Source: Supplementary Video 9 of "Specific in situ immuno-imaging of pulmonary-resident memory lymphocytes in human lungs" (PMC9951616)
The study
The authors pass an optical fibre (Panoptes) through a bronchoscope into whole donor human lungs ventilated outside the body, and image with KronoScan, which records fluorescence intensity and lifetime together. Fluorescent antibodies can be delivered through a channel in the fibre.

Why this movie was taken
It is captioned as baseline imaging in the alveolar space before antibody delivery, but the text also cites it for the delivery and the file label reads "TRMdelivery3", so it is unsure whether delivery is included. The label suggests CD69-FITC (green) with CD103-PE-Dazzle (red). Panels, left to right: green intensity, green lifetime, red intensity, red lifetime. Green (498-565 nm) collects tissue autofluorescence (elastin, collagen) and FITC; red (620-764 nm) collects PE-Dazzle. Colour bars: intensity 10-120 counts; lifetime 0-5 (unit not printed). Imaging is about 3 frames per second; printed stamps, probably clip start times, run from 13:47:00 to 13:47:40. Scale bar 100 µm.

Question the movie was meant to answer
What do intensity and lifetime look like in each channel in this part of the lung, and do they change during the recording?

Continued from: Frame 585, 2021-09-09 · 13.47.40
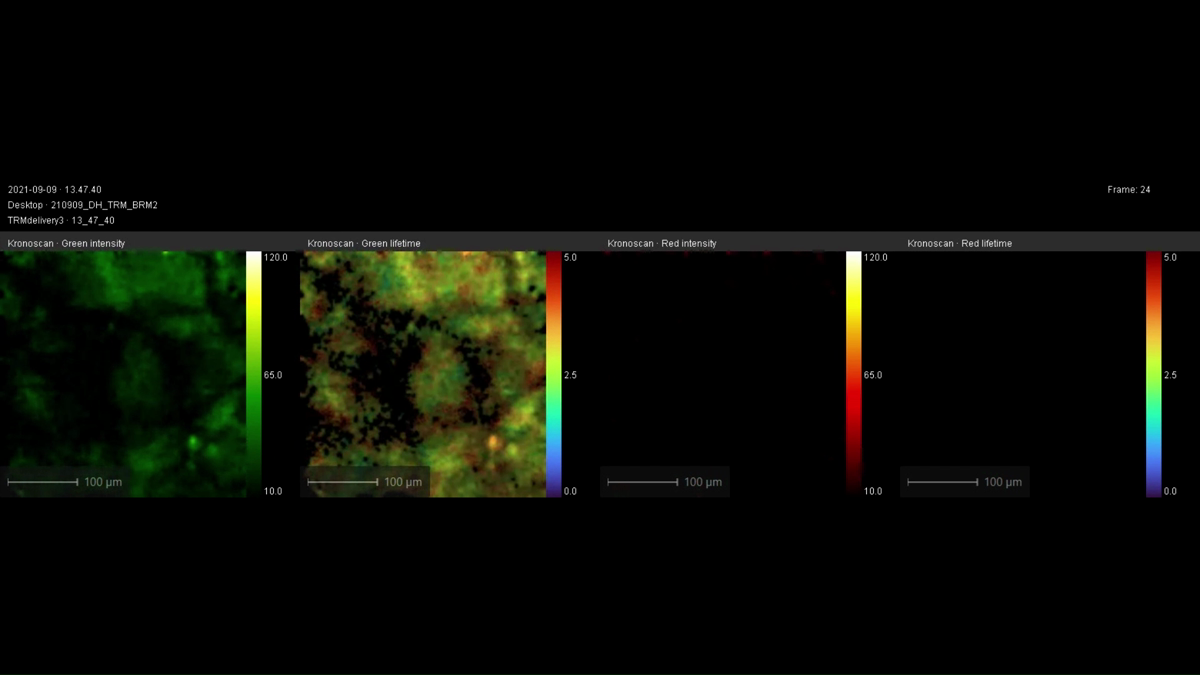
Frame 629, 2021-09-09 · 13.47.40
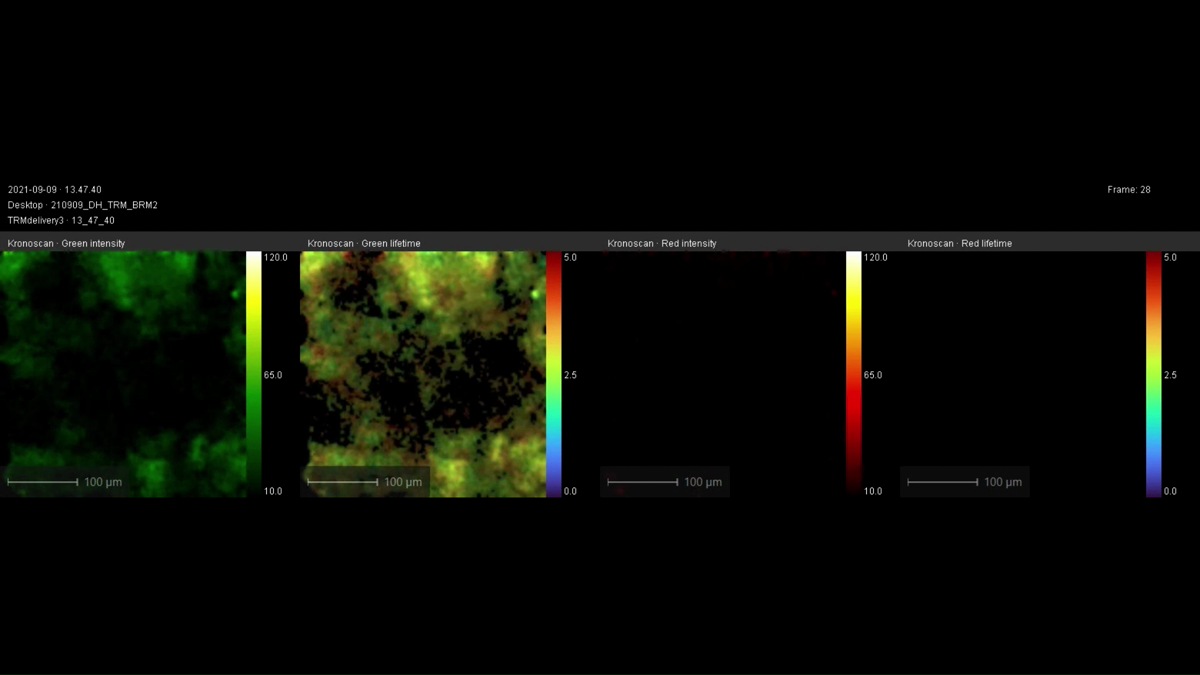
The lung pulls much of this tissue away from the fibre, then settles with septal tissue pressed against opposite sides of a large, dim centre. The oval patch fades and loses its outline first. Within the next third of a second it breaks up, and the small body vanishes with the surrounding tissue. The upper sheet then brightens and extends inward again over the last half-second. The dim region, roughly 150-200 µm across, is about the size of a human alveolus, so an airspace may have opened against the tip, though tissue moving out of focus would look similar. The small body's brief view leaves unlabelled cell or fibre unresolved.

The bright tissue keeps lifetimes near 2.5-3, so contact has changed more than fluorophore.

The compact body at the field's edge brightens again in its old place while tissue moves, with a faint PE-Dazzle-channel speck and no displayed red lifetime, as expected of material on the fibre. CD103 labelling remains unshown.

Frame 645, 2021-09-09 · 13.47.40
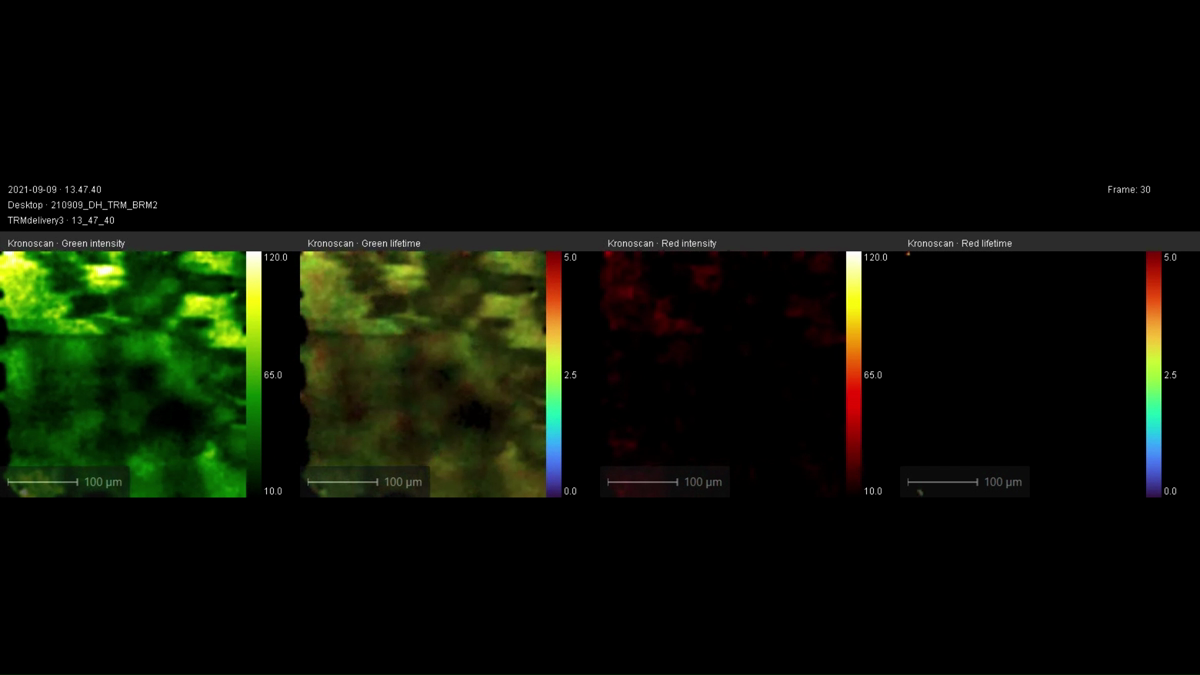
Fluorescent liquid probably reaches the space between the fibre and the alveolar wall within about two-thirds of a second. Haze and rounded bodies first fill the dim centre. One, about 140 µm across with a smooth, dark rim, looks like a gas bubble against the tip, though a septum around an airspace could look similar. A much brighter sheet follows, entering near the end of one scan and cut off by a straight edge in the next. With line-by-line scanning, that fits one surge lasting roughly 0.15 seconds, so these edges are probably not anatomical borders. Dense tissue pressed briefly by a breath remains possible.

Red signal now spreads beyond specks, following the brightest green without forming cell-sized bodies. Matrix of similar green brightness in the first clip gave almost none, so the sheet probably carries something redder than that matrix. Unbound PE-Dazzle antibody would fit; blood or pigment could too. Its green lifetime, near 2.9, does not separate them: in a later recording through this fibre, made after another antibody delivery, a bright, curved-edged sheet also reads about 2.9. No CD103-bearing cell stands out.

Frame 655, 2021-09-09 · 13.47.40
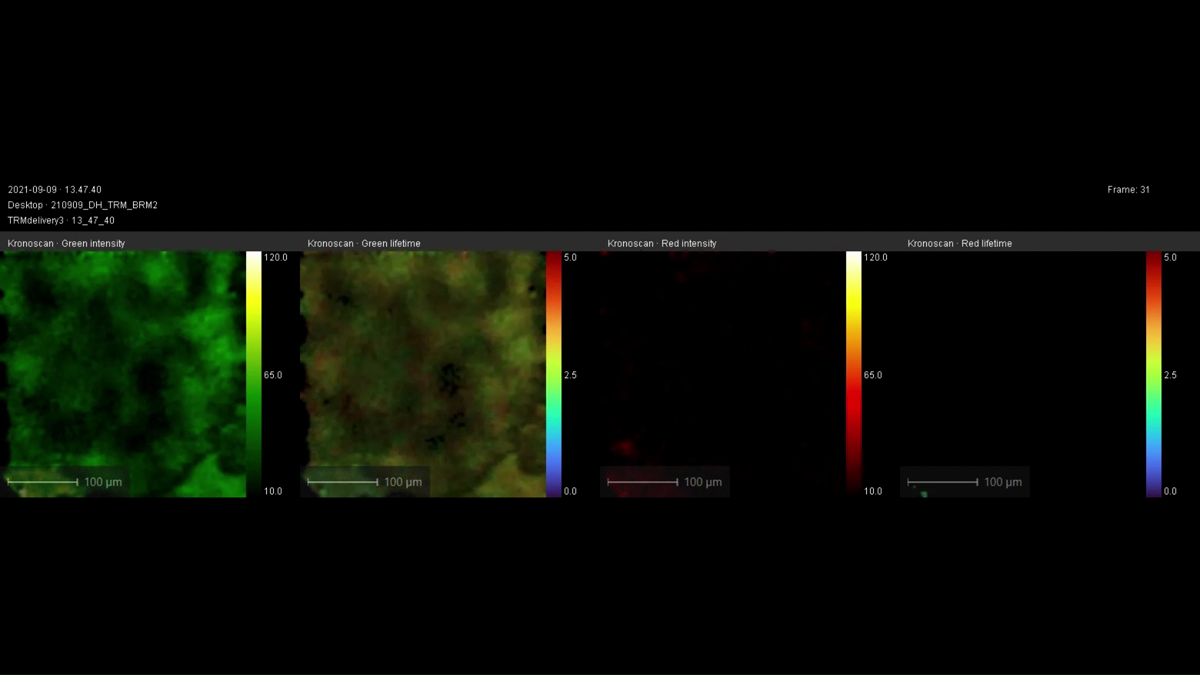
The bright sheet has gone from the alveolar wall within about a third of a second, leaving haze over the whole fibre tip. The field is clearly brighter than before the surge, its dim centre has not returned, and sharp strands have been lost, as a thin film of fluorescent liquid between fibre and wall would cause. Tissue lying slightly out of focus could look similar. One dark pocket and a patch near the edge lie close to where they were in the lower, hazy part of the previous frame, so the sheet passed in a single brief surge. At one corner, a broad sheet with a crisp border comes into view, either wall near the focal plane or an edge of the liquid.

Green lifetimes remain mostly near 2.8-3, with small gaps where signal is weak. The widespread red signal leaves with the sheet, as displaced antibody solution would, though passing tissue would do the same. A faint red patch remains near an earlier one, without a distinct green partner; it looks too large for one lymphocyte. A speck at the bottom edge gives a shorter red lifetime, around 2. Other recordings through this fibre show a speck in that place, so it is not a CD103-bearing cell.

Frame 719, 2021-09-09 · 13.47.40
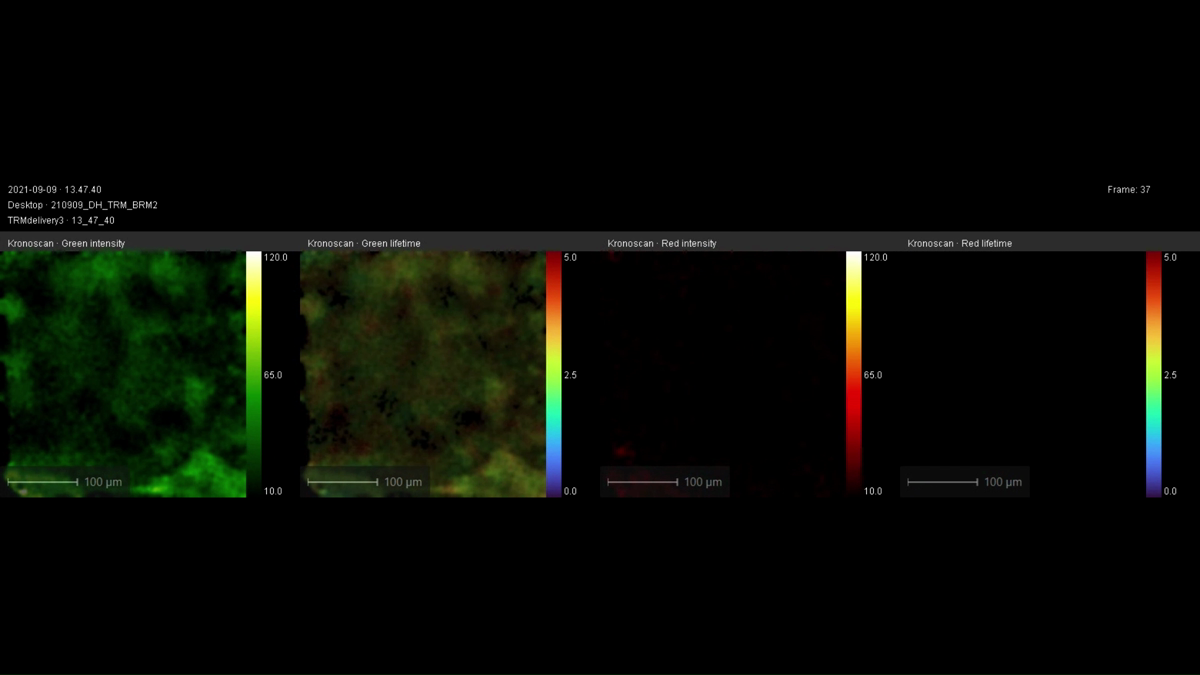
The haze over the alveolar wall thins slowly for about 2 seconds, after one quick shift at the start. In the first third of a second, a broad band of septum breaks into separate patches and the dark pocket beside it fills with haze. The remaining layout then mostly holds: a tissue patch about 40 µm across barely moves, while a bridging septum above it thins and fades. Slow dimming with so little displacement suggests tissue drifting out of focus or loosening contact, perhaps late in a breath, or a fluorescent film draining away. The field stays brighter than before the surge. The crisp corner sheet keeps its peak until the last frame, then flattens.

Green lifetimes remain mostly near 2.6-2.9. Longer values and gaps accompany the dimmest tissue, so they probably reflect few photons.

The faint red patch stays put through the initial shift and then weakens, so it probably belongs to the fibre. The bottom-edge speck's red lifetime drops out, returns and drops out again, as a signal near threshold would. Neither shows CD103-bearing cells or bound antibody.

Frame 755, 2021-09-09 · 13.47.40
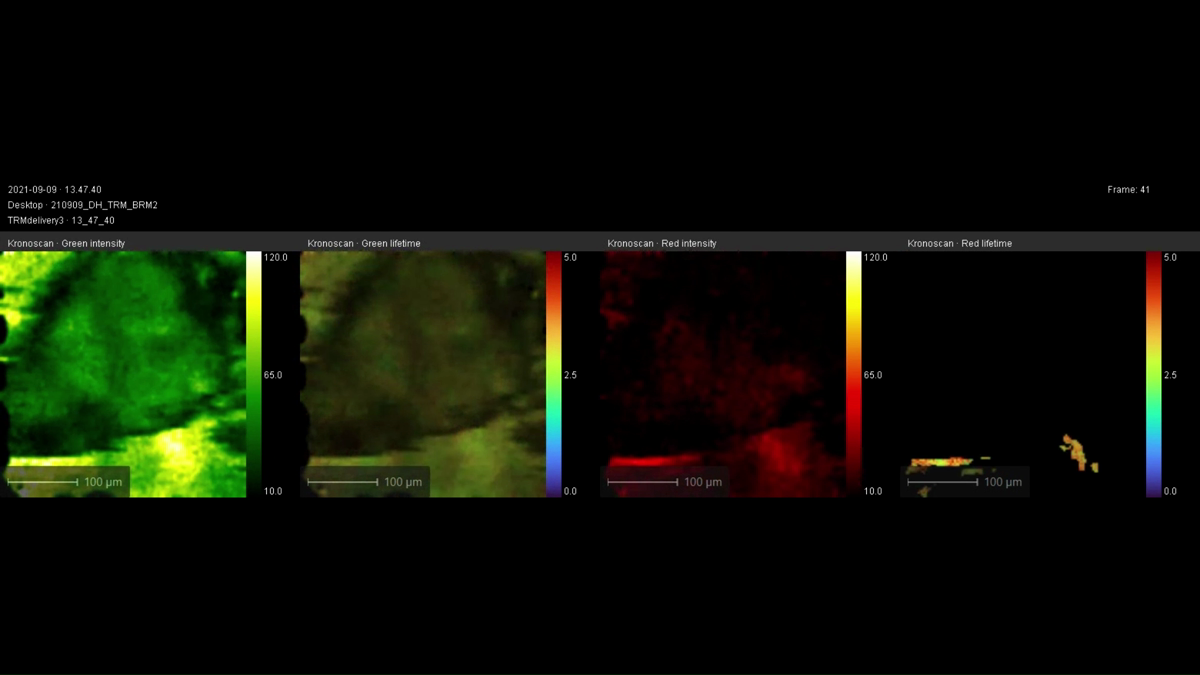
Fluorescent liquid probably surges back between the fibre and the alveolar wall over about 1.3 seconds, ending the slow dimming. A hazy sheet brightens first and partly fades, then bright material enters along the lower edge and spreads inward, fastest in the last third of a second. By then, a rounded, dimmer body roughly 220 µm wide fills the centre, with a smooth, dark margin and bright material on either side. A gas pocket with the wall showing faintly through it would look like this. A rounded sheet of septum beside dense, compressed tissue is possible. The flat, horizontal edge of the brightest strip may come from motion during the scan.

Green lifetimes settle near 2.9, which fits matrix and solution alike. Red signal returns, strongest in the bright material along the lower edge, where it yields patchy lifetimes mostly near 3.2-3.5. That material is far redder than first-clip matrix of similar green brightness, so a PE-Dazzle contribution is likely, although pigment or blood could add to it. Equally bright material at the upper edge is only faintly red, so the sources are mixed. The broad, irregular patches do not identify CD103-bearing cells.

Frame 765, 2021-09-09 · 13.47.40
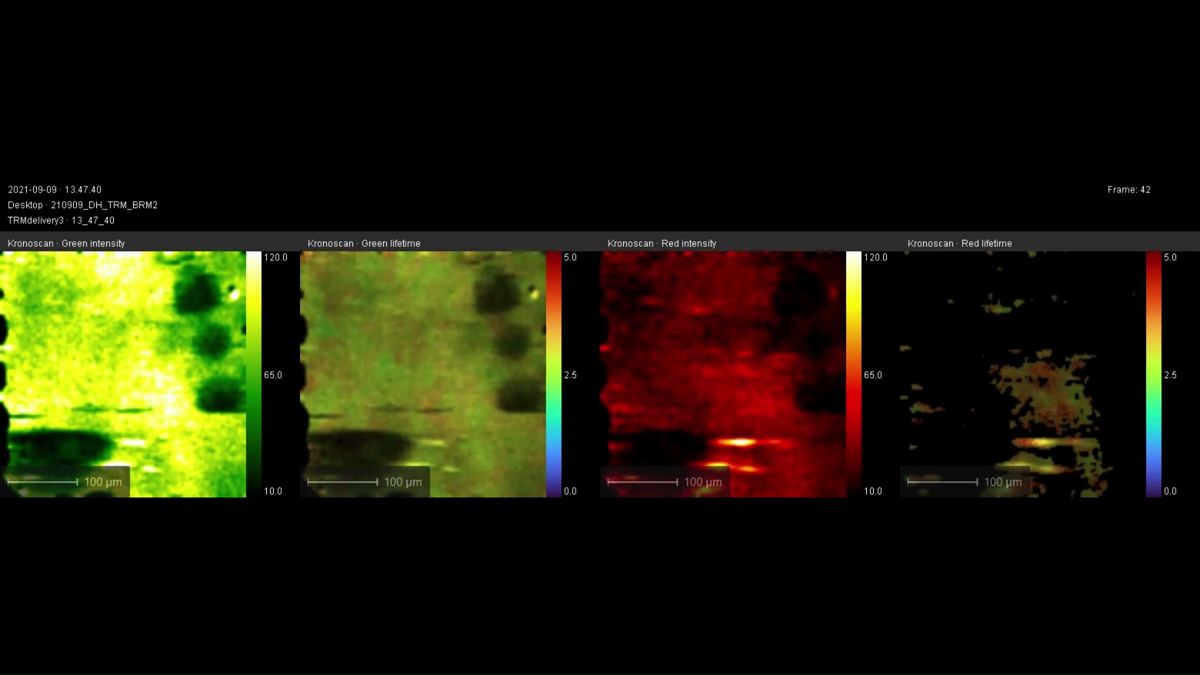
Fluorescent liquid now fills most of the space against the fibre within about a third of a second: a bright, nearly uniform layer hides the alveolar wall and shows no septal strands. Dark pockets in it, two of them rounded and about 50-65 µm across, are probably gas bubbles. Flat-edged pockets and horizontal streaks suggest bubbles moving quickly during the scan. Septa pressed flat by a breath would be less even, but are not excluded. The layer looks like the bright, curved-edged sheet in a later recording after another antibody delivery through this fibre, so arriving antibody solution is the best explanation, although no injection is recorded here.

Green lifetime stays near 2.9, close to both matrix and that sheet. Red signal is now widespread, strongest toward the middle and lower field and in the streaks. It is roughly 17-24 counts above the display floor, where similarly bright first-clip matrix gave almost none, so this is more than extra photons from matrix. Its lifetime, about 3.1-3.6, overlaps that of labelled cells in recordings after delivery, so PE-Dazzle is likely but not proved. Red still does not track green exactly, and no compact CD103-bearing cells stand out.

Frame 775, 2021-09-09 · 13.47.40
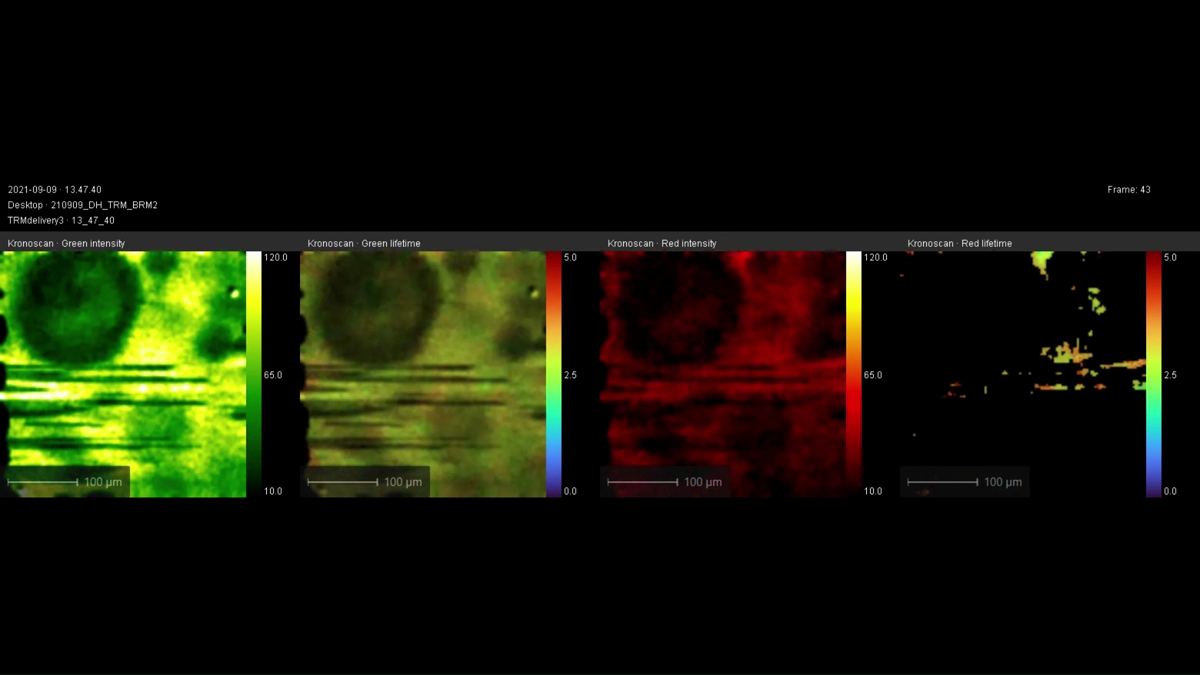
Liquid still lies between the fibre and the alveolar wall, with gas trapped in it. Within about a third of a second, the dark pockets give way to a nearly circular one roughly 190 µm across, with a smooth outline, darker rim and faint interior. A gas bubble rounded by surface tension would look like this. An alveolus could be this size, but septa usually show strands, and none is clear here. Dark horizontal streaks below it suggest bubbles or fluid passing faster than the line-by-line scan.

This strengthens the case for fluid, probably antibody solution, over septa pressed flat. Unbound antibody would glow diffusely before marking any cell. Green lifetime stays near 2.9, where matrix and antibody-conjugated FITC could overlap, so its source remains unresolved.

Red signal weakens and its intense streaks vanish, leaving scattered lifetimes around 2.9-3.6. At equal green brightness the layer is about as red as before, so part of the weakening is simply less liquid in view. No CD103-bearing cell stands out. The small bright edge body holds its place through this upheaval, strongly supporting material on the fibre.

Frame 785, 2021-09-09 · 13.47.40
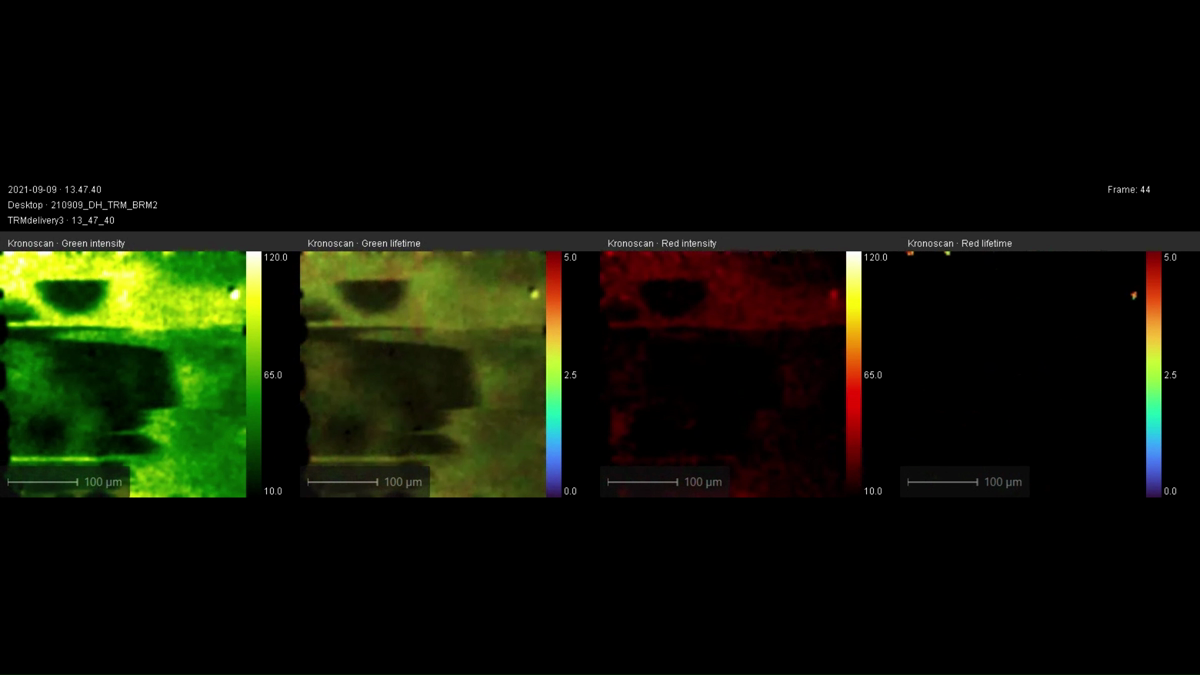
Gas and liquid are still exchanging quickly between the fibre and the alveolar wall. Within about a third of a second the round pocket is replaced by a half-moon roughly 100 µm wide and a stepped dark region about 250 µm across. Their smooth curves joined to flat, horizontal edges fit bubbles moving or merging during the line-by-line scan. An airspace jerked past the tip could be cut off similarly, but septal strands are still not evident.

The bright layer dims abruptly across the full width below the half-moon, so the change probably happened mid-scan. Displaced or thinned fluid would explain this, and such rapid loss argues against antibody already fixed to cells in view. Green lifetime remains near 3, leaving matrix and FITC unresolved.

Red signal falls further, and its lifetime nearly disappears, probably for lack of photons. The fixed edge body now gives a red lifetime near 3.5, but its persistence still favours material on the fibre over a CD103-bearing cell.

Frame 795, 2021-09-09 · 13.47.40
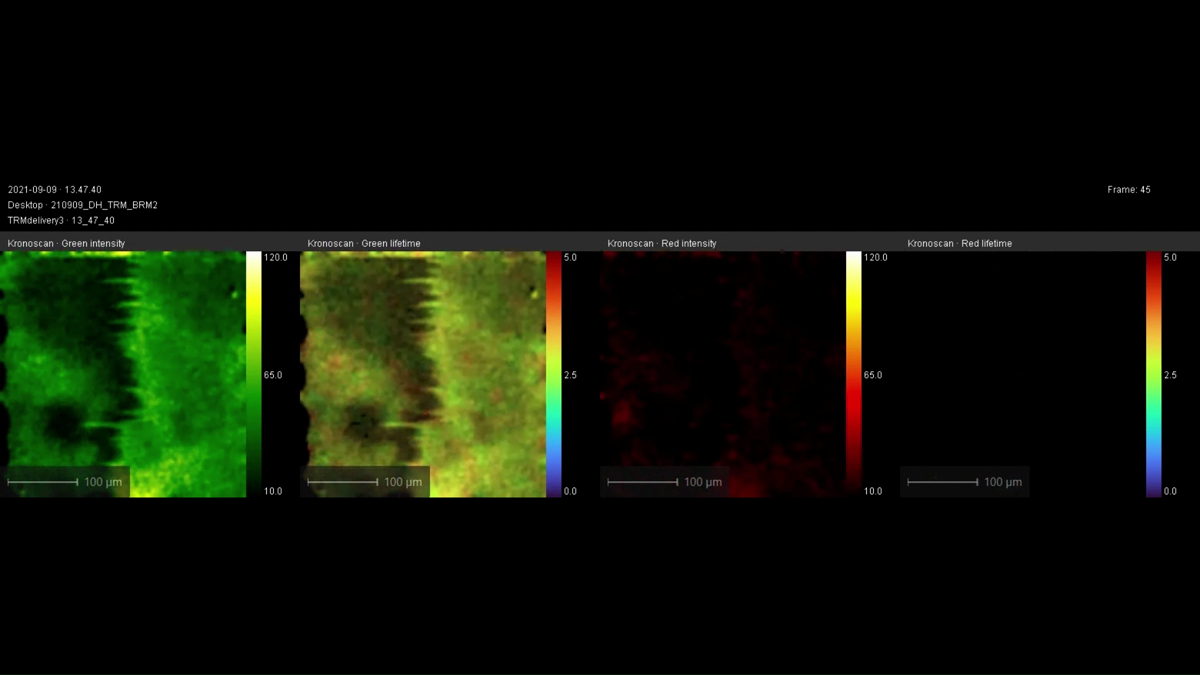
A gas-liquid boundary now probably stands between the fibre and the alveolar wall, swinging rapidly from side to side. Within about a third of a second, the half-moon and most of the bright layer disappear. A dim region up to roughly 180 µm wide now meets an even, moderately bright one along a toothed edge. Its horizontal spikes, some reaching tens of micrometres, fit a meniscus trembling between scan lines. A vibrating septum edge could be cut up similarly, but the bright side still lacks matrix strands.

Haze recovers within the dim side around a dark pocket near an earlier one, suggesting the wall or a thin fluid film is showing through.

Green lifetime stays near 2.8-2.9, more mixed where dim, so this looks like less fluorescent material in view. Red signal is now sparse and has no displayed lifetime. The fixed edge body also dims. If antibody solution did arrive, nothing here shows it retained on CD103-bearing cells.

